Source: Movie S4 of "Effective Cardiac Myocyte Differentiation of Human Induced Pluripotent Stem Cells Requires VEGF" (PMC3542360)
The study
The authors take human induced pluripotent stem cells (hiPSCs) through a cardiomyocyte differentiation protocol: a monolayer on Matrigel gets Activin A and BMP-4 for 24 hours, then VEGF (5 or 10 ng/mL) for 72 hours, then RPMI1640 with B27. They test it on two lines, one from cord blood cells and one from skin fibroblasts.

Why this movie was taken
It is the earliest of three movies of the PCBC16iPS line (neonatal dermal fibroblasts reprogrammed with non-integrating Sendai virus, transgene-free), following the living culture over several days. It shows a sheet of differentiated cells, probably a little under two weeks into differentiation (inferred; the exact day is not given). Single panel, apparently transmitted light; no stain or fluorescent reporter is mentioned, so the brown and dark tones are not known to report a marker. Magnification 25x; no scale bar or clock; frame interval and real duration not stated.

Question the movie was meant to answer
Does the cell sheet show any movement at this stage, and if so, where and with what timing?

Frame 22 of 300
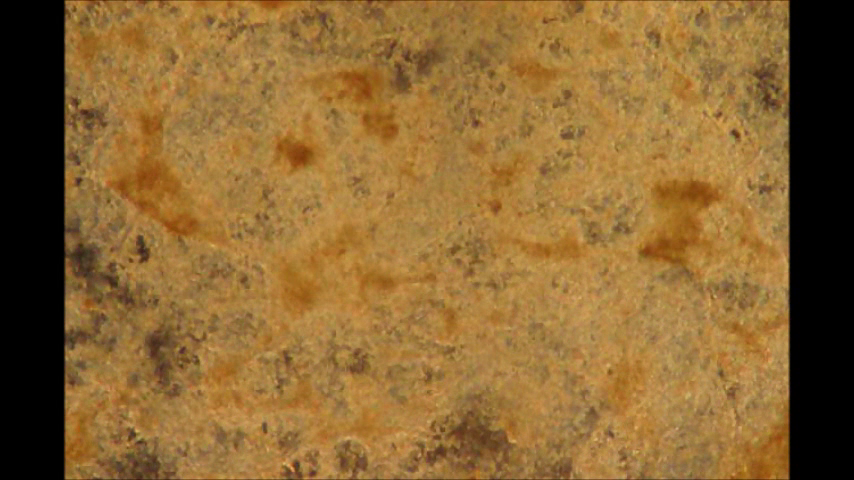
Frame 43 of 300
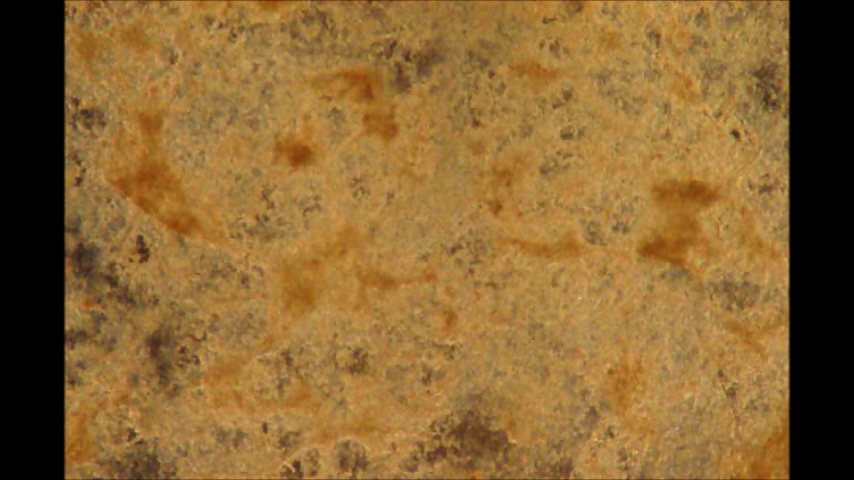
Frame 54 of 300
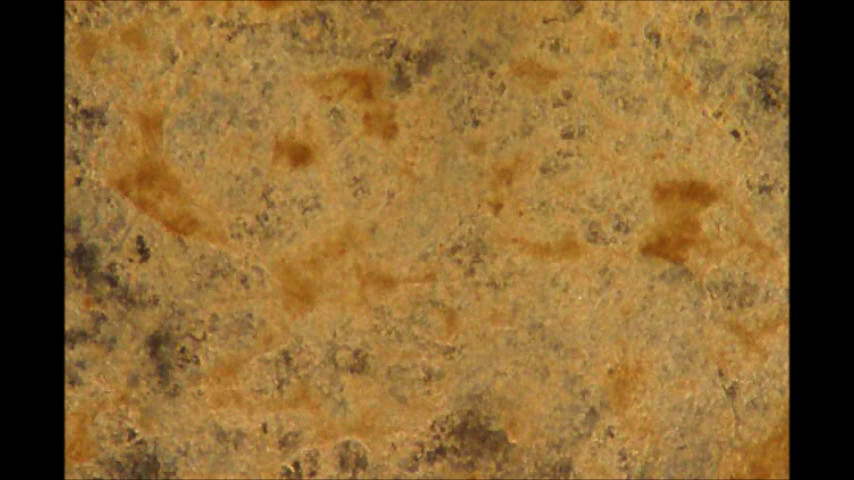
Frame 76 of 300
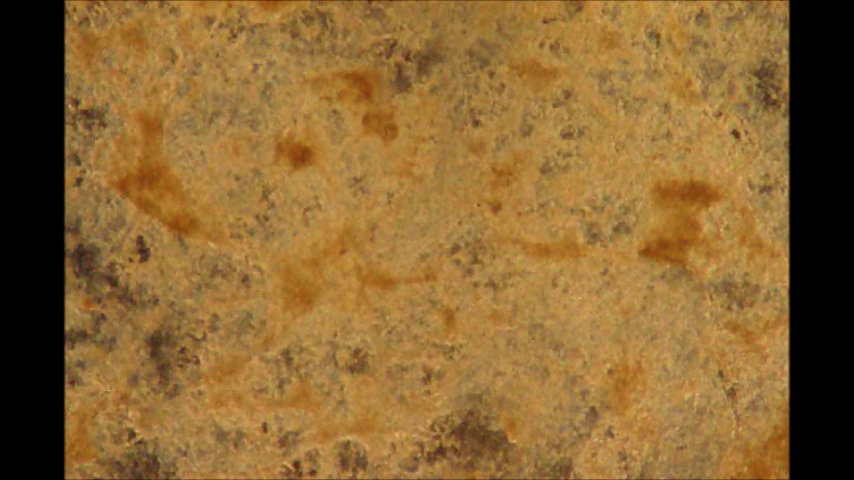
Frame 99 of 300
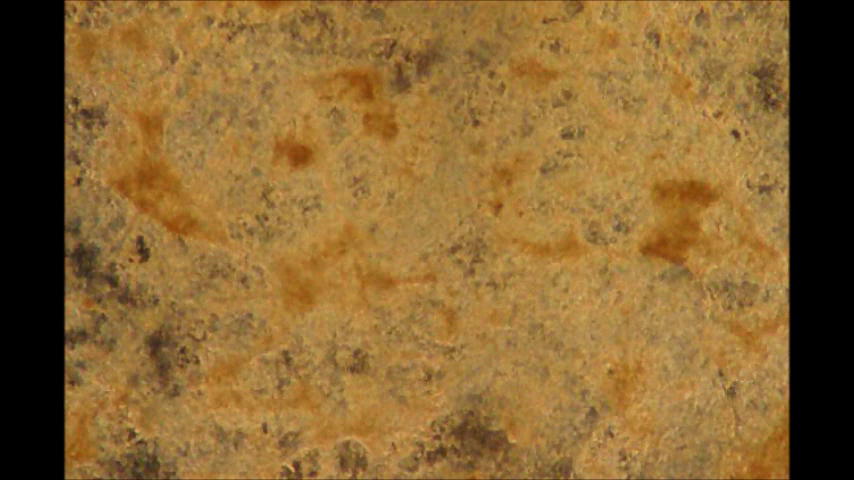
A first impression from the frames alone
The wave takes about 37 of every 45 frames to cross, so re-entry outside the field is a live alternative to a pacemaker. Seen in frames: the far edge contracts about 37 frames after the start, and the compact patch's surroundings contract again about 8 frames later, so the end of one wave almost meets the next. If playback is near 30 frames per second (a guess), the crossing takes over a second. Established: a healthy monolayer would conduct across a few millimetres much faster. Inference: conduction may be delayed at weakly coupled bridges. Because the crossing time is close to the period, excitation could instead be returning to its starting point around a loop partly outside the view. The movie does not show such a return path.

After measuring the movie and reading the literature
Heart-cell beat may circle a nearly still patch
In one movie of human stem-cell-derived heart cells two days after they began to beat, the contraction takes almost a whole beat to cross the picture, and one branch of it curls around a nearly still patch and comes back to within a short untraced gap of its starting point about 7 frames before the next beat, so the beat may be chasing its own tail, although a pacemaker is not excluded.

What could not be shown comes first. Nothing in the movie tests cause, and the loop described below is not traced all the way round: about 35 px next to the origin gave no reproducible wave in independent boxes (2/5, 2/5 and 1/5 beats).

The reader claimed that the contraction takes most of a beat to cross the field, so that excitation might return by a loop outside the view. The timing is right and slightly understated. The sheet beats every 45.4 frames. Timed by fastest local shortening, the wave starts near (300,115) and reaches the lower right 42 frames later; the two halves of the movie agree to a median half frame.

The off-field loop is not the best candidate, because a better one lies in the picture. A second branch runs down from the same start, turns left below a nearly still patch, climbs the left side and crosses the top strip to the right. In separate boxes the times are 13.5, 18.1, 26.6, 31.9, 36.1, 38.6, 43.1, 46.2, 48.7 and 51.7, and the origin fires again at 58.9. Shortening fell on time in 5/5, 5/5, 5/5, 6/6, 6/6, 4/6, 6/6, 4/6, 6/6 and 5/5 beats; three static control boxes gave 0/6, 0/5 and 0/6. The branch thus arrives above the origin about 7 frames before each scorable beat.

The natural reading is a wave circling the patch, with the beat period as lap time. I put it at about even odds. Two results weaken it. One is the gap. The other is that the patch is not wholly still: one box in it shortens weakly at 21.3 in 5/5 beats, though 8 of 9 interior grid cells show nothing reproducible. A pacemaker at the origin with a line of block above it would fit both, and needs only a coincidence of about 1 in 5. The smoothed maps look more closed than the independent boxes allow. Contraction order may also differ from electrical order.

The claim covers one movie. None of five others gave a readable loop, and none shows this field at another time as far as I can tell.

The passages of the source paper read, and Figures 3, 5 and 7, do not report wave timing or re-entry. Figure 3 shows only 60% of this line's cells as cTnT-positive at day 30, so inactive patches are expected. Re-entry is known in engineered hiPSC rings (PMC7070090). What would be new is its presence in an unshaped, newly beating culture. Decisive test: cut the bridge at the top of the patch. Re-entry predicts that the rhythm stops or jumps; a pacemaker predicts the same period.

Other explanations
1) Focal pacemaker near (300,115), with the left branch dying at the untraced gap: about 38%. For: the gap; the weak shortening inside the patch at 21.3, as if spreading leftward from the origin; the wave leaves the origin as from a focus. Against: the branch end would have to arrive about 7 frames before each firing by chance (roughly 1 in 5, my estimate). My earlier argument that tissue above the origin does not shorten after it is withdrawn: the boxes there give no readable time (1/5).
2) Re-entry through tissue outside the field, the reader's alternative: about 7%. For: the lower-right end comes about 3 frames before the next start. Against: that end is about 550 px from the origin, too far at 15-20 px/frame; but another outside route, for example above the top edge, cannot be seen.
3) Passive tugging or misread relaxation producing the apparent order: about 5%. Against: controls 0/6, 0/5, 0/6 and agreement between halves. For: secondary shortening minima in the top strip (16.3, 23.3, 31.9).
Playback: slowing would change speed, not the loop. S5 would beat about 105/min at 30 fps and over 300/min if slowed several-fold, so near real time is likely (inference).

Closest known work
Nearest, opened: PMC7070090, hiPSC-cardiomyocytes moulded into rings spontaneously carry re-entrant waves at 2-4 Hz and about 2 cm/s. Same: spontaneous circulation in human iPSC heart cells, lap length setting the rate. Differs: engineered ring on a pillar, calcium imaging, fast. Left as new, if true: circulation in an unshaped differentiation culture two days after first beating, at a slow, ordinary-looking rate.
PMC6004038, opened: spontaneous microscopic re-entry in mouse HL1-6 monolayers with slow conduction (about 41 mm/s) by fluorescence mapping.
PMC5339708, opened: human ES-derived monolayers conduct at about 35 mm/s at day 18, up to 120 mm/s at day 28; slow early conduction expected.
PMC7511828, opened: motion vectors and field potentials in hiPSC-CM sheets; contraction order need not follow electrical order.
PMC4452796, PMC7031392: abstracts only.

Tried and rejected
Peak speed as timing: mixes contraction with relaxation. First motion estimate spoiled by the black border, redone. First batch on other movies gave no output, rerun. Beat-to-beat jitter: no discrimination. Winding alone: partial-coverage false positives. Smoothed closure at (281,69), R 0.87: not confirmed in independent boxes. At the lower threshold two lower-left sectors were mixed (R 0.04-0.15); an independent box there gave 26.6 in 5/5. Top-strip box at (245,23): the halves disagree (32.4 against 0.5) and only 4/6 beats fit; the box left of it also 4/6. Grid cells off the sequence, such as 9 at (200,46) and 2 at (116,190), were reproducible and are unexplained. Speed in mm/s not given: no scale bar.

